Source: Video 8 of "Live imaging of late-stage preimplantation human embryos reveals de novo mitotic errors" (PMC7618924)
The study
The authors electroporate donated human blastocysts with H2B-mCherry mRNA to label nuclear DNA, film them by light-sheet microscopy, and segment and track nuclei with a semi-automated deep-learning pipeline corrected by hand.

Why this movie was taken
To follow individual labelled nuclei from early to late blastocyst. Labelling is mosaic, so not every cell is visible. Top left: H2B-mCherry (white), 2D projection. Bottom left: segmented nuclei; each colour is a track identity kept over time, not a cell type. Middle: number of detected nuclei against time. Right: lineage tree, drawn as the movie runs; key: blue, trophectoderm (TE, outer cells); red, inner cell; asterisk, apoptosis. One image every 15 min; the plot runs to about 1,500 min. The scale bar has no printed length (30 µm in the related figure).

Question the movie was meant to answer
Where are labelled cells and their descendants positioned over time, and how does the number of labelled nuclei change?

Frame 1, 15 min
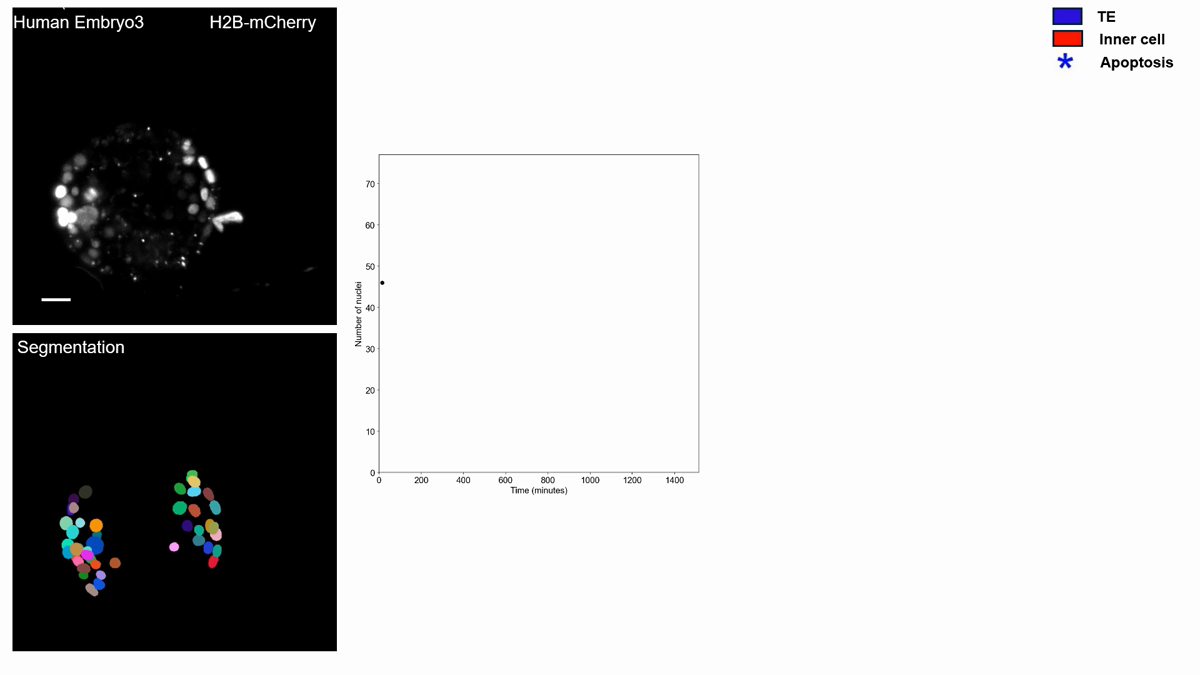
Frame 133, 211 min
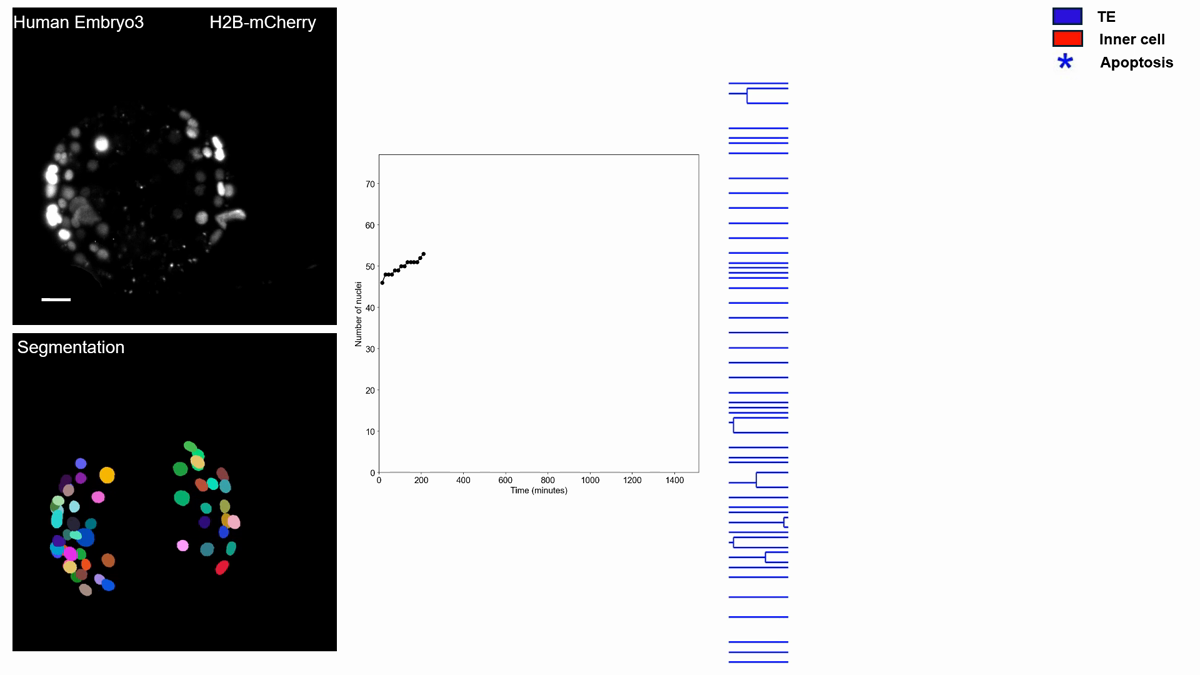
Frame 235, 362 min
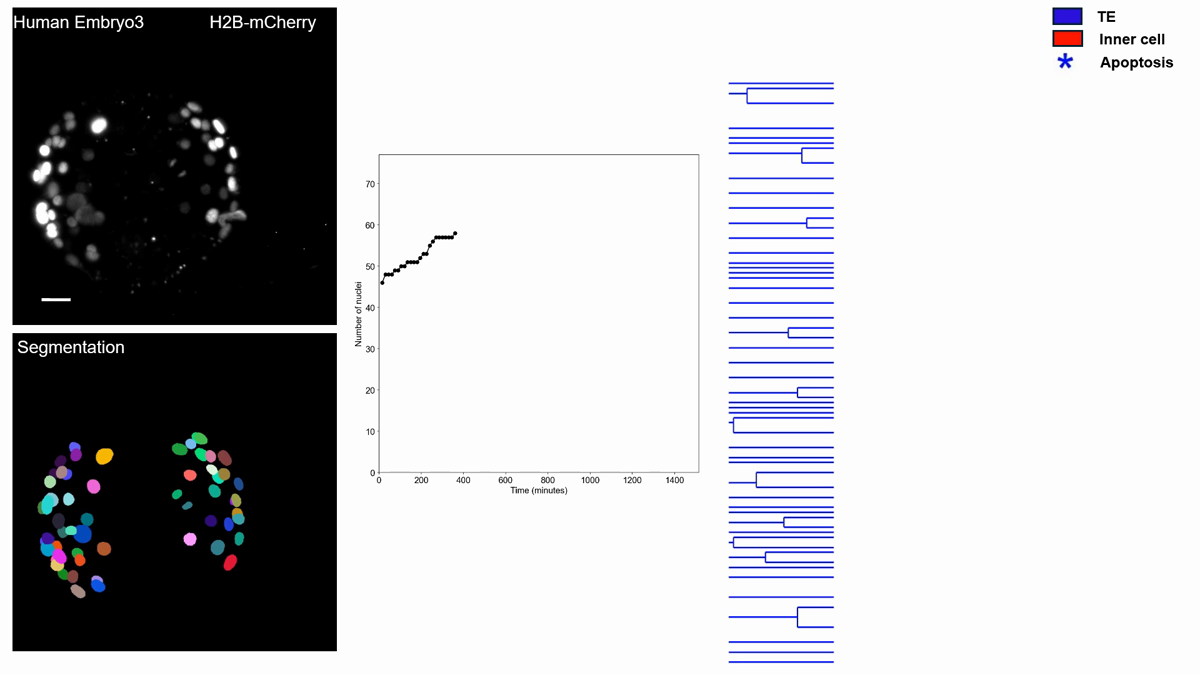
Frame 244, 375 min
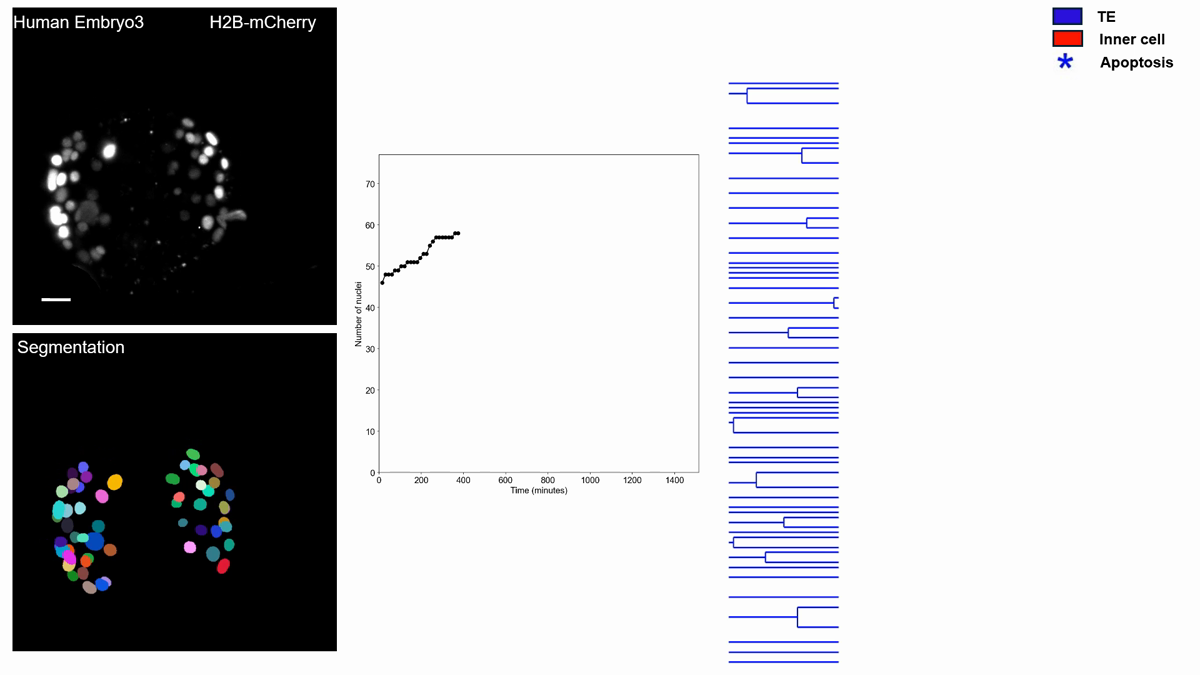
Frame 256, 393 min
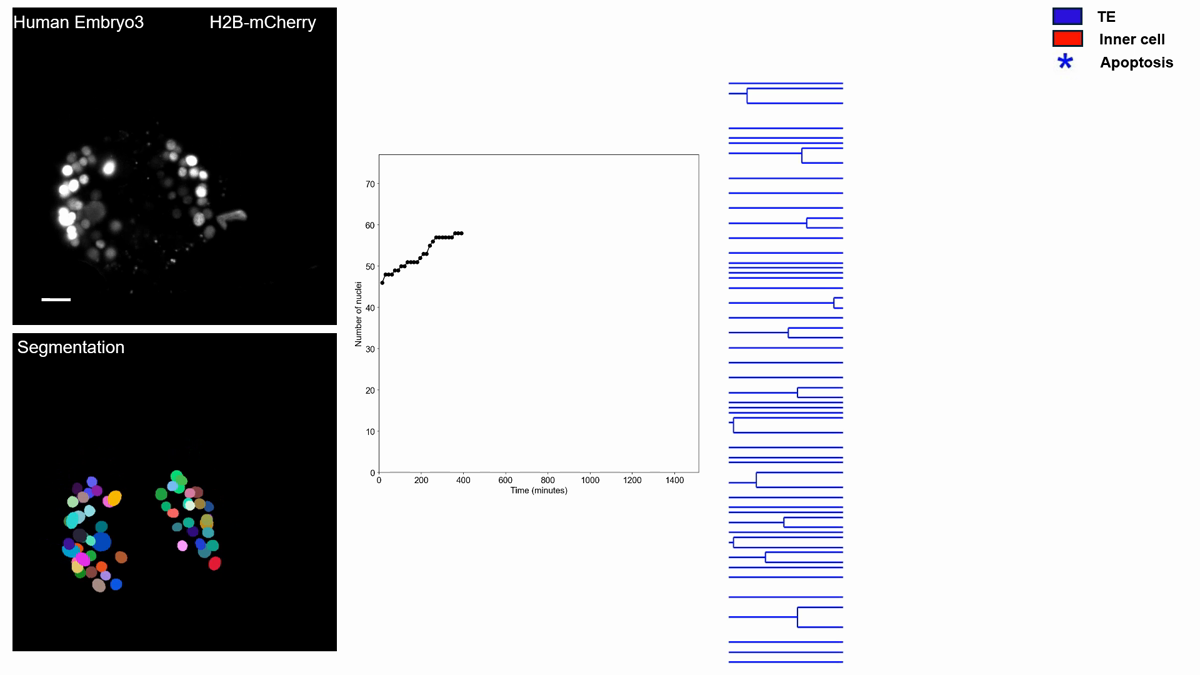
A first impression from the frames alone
Every collapse returns the shell to about the same small size, close to its starting size, whatever its size beforehand. Read roughly off the segmentation sheets in arbitrary units of width x height, the labelled span is about 70 x 54 at 15 min. It is about 87 x 69, 94 x 101 and 104 x 78 just before the three collapses, and about 66 x 50, 71 x 56 and 62 x 46 just after. The collapses look progressively worse mainly because the embryo starts larger. The floor barely changes, although labelled nuclei rise from 46 to about 70. Inference: each collapse may empty the cavity or relax the TE to an elastic rest size, rather than release a fixed fraction of fluid. If so, the added TE cells have not enlarged the rest area of the sheet, so growth is mostly reversible stretch plus cleavage-like subdivision. This pattern was not drawn out in the notes.

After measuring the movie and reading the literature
Big collapses shrink embryo to similar small size
In one filmed human embryo, four of four large collapses ended at a roughly similar small outline although the outline before the last was over twice that before the first, while a smaller collapse in the same embryo stopped well short, and it remains untested whether the inner cavity emptied.

What is missing comes first. The claim that collapse empties the cavity needs 3D volume and a membrane or cavity signal at each minimum. Neither can be had from these projected movies, so the mechanism is untested, and the first reader's further inference, that the outer sheet's rest area has not grown, is unsupported: a collapsed sheet can fold or thicken.

What is seen is size. Blastocysts pump fluid in, stretch, and now and then deflate. In Video 8 the outline of the tracked nuclei ends three collapses at 15.7, 17.4 and 13.0 thousand pixels, from 28.0, 38.7 and 40.4 thousand. Peaks there vary scarcely more than floors, so this is suggestive only.

Video 2 follows what is visibly the same embryo to 46 h. Its fourth large collapse starts from 569 thousand Video 2 pixels, over twice the first peak, and ends at 136 thousand; the earlier floors are 151, 171 and 117 thousand. So 4 of 4 large collapses in this embryo end within 1.46-fold, and embryo 2 gives 2 of 2, at 14.8 and 15.7 thousand Video 9 pixels. Smaller drops do not obey: 294 to 223 thousand in the same embryo, and 32.2 to 27.1 thousand in embryo 2. 'Every collapse' is therefore wrong, and choosing large drops partly chooses low floors.

Several measurements count against a simple fixed floor. The two later floors are lower than the two earlier ones. Loss of area, 41, 51, 63 and 76 per cent, follows the order of events better than peak size, so collapses may simply deepen with age. The embryo reorients before the third. Dropping half the nuclei shrinks the floor outlines by about 15 per cent, so denser labelling inflates later outlines. Nuclei do not clearly fill the centre: their central share goes 8 to 6, 5 to 18, and 21 to 26 per cent across the three collapses, and the first two floors keep a dark middle. The scale bars disagree, so an egg-sized floor cannot be claimed. The match with the starting size may be chance: these are thawed embryos, and this one is already expanding at the start.

Near-emptying to a tissue-set size remains the likeliest reading, at about 50 per cent, for six events in two embryos.

The paper reports growth and collapse cycles, and a legend says 3D hull volumes are plotted for eight embryos; I could not open that figure. The nearest paper, PMC6993169, separates collapse from contraction by volume loss. Comparing repeated floors within one embryo is what I did not find in print, and the paper's own eight traces could settle it.

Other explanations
(1) Elastic or contractile rest size of the TE (about 17%): predicts the same floor; not separable here. A constant outline does not show a constant sheet rest area, since a collapsed sheet can thicken and fold; that part of the first reader's inference is unsupported.
(2) Depth of collapse increasing with age or hatching, with floors alike by coincidence (about 13%): supported by losses of 41, 51, 63, 76% in event order and by the two later floors being the lower. In embryo 2 the two large losses are about 63% and 50%, opposite in order (with an unsure second peak).
(3) Mostly sampling, rotation and 15 min interval (about 14%): cannot make the collapses, seen in raw and segmented panels, but could make or hide much of the 1.3 to 1.5-fold floor difference.
(4) One fixed fraction released each time (about 2%): disfavoured by 41-76%.
(5) Zona or chamber sets the floor (about 4%): zona not labelled, untested.
(6) 'Every collapse' obeys the rule: rejected.

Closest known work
Nearest opened: PMC6993169: human blastocysts; collapse is >50% volume loss, contraction less, from maximum and smallest surface. Same: two sizes of event, minimum size measured. Differs: no comparison of repeated floors within an embryo in the passages read.
PMC11247853 (opened): AI measures minimum cavity area, shrinkage and repeated collapses; no within-embryo floor comparison in the passages read.
PMC6334947 (opened): thawed human blastocysts, area before and after contraction, mean 2.0 contractions; related to TE number, not floors.
PMC8933899 (opened): surface growth; leaves number and extent of collapses for later.
PMC12043133 (opened): mouse sodium and area with collapses.
PMC8664257 (opened): Hydra spheroids inflate, rupture at a stretch threshold and deflate; same sawtooth kind.
PMC6912163 (abstract only): mouse lumen expansion and fate.
Left as new, in what I read: comparing floors across repeated large collapses in one human embryo (4 events, plus 2 in another). Passages and abstracts only, so this is not proof of absence.

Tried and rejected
Raw-signal hulls over the whole panel were dropped: V-shaped debris and extruded material inflate them. First hulls for Videos 7 and 9 included white panel edges and were redone. Colour-based nucleus counts (42-71) fall below the movie's own count because colours repeat or overlap; used only for sampling scatter and central share. In my first submission I used the third floor's central share as support for emptying; it was already 21% before that collapse, so I withdraw it. Microns not relied on (bars disagree). Fixed-fraction and 'every collapse' readings rejected. The rise in labelled nuclei is known only to 1,500 min (movie's plot), not to the fourth collapse.

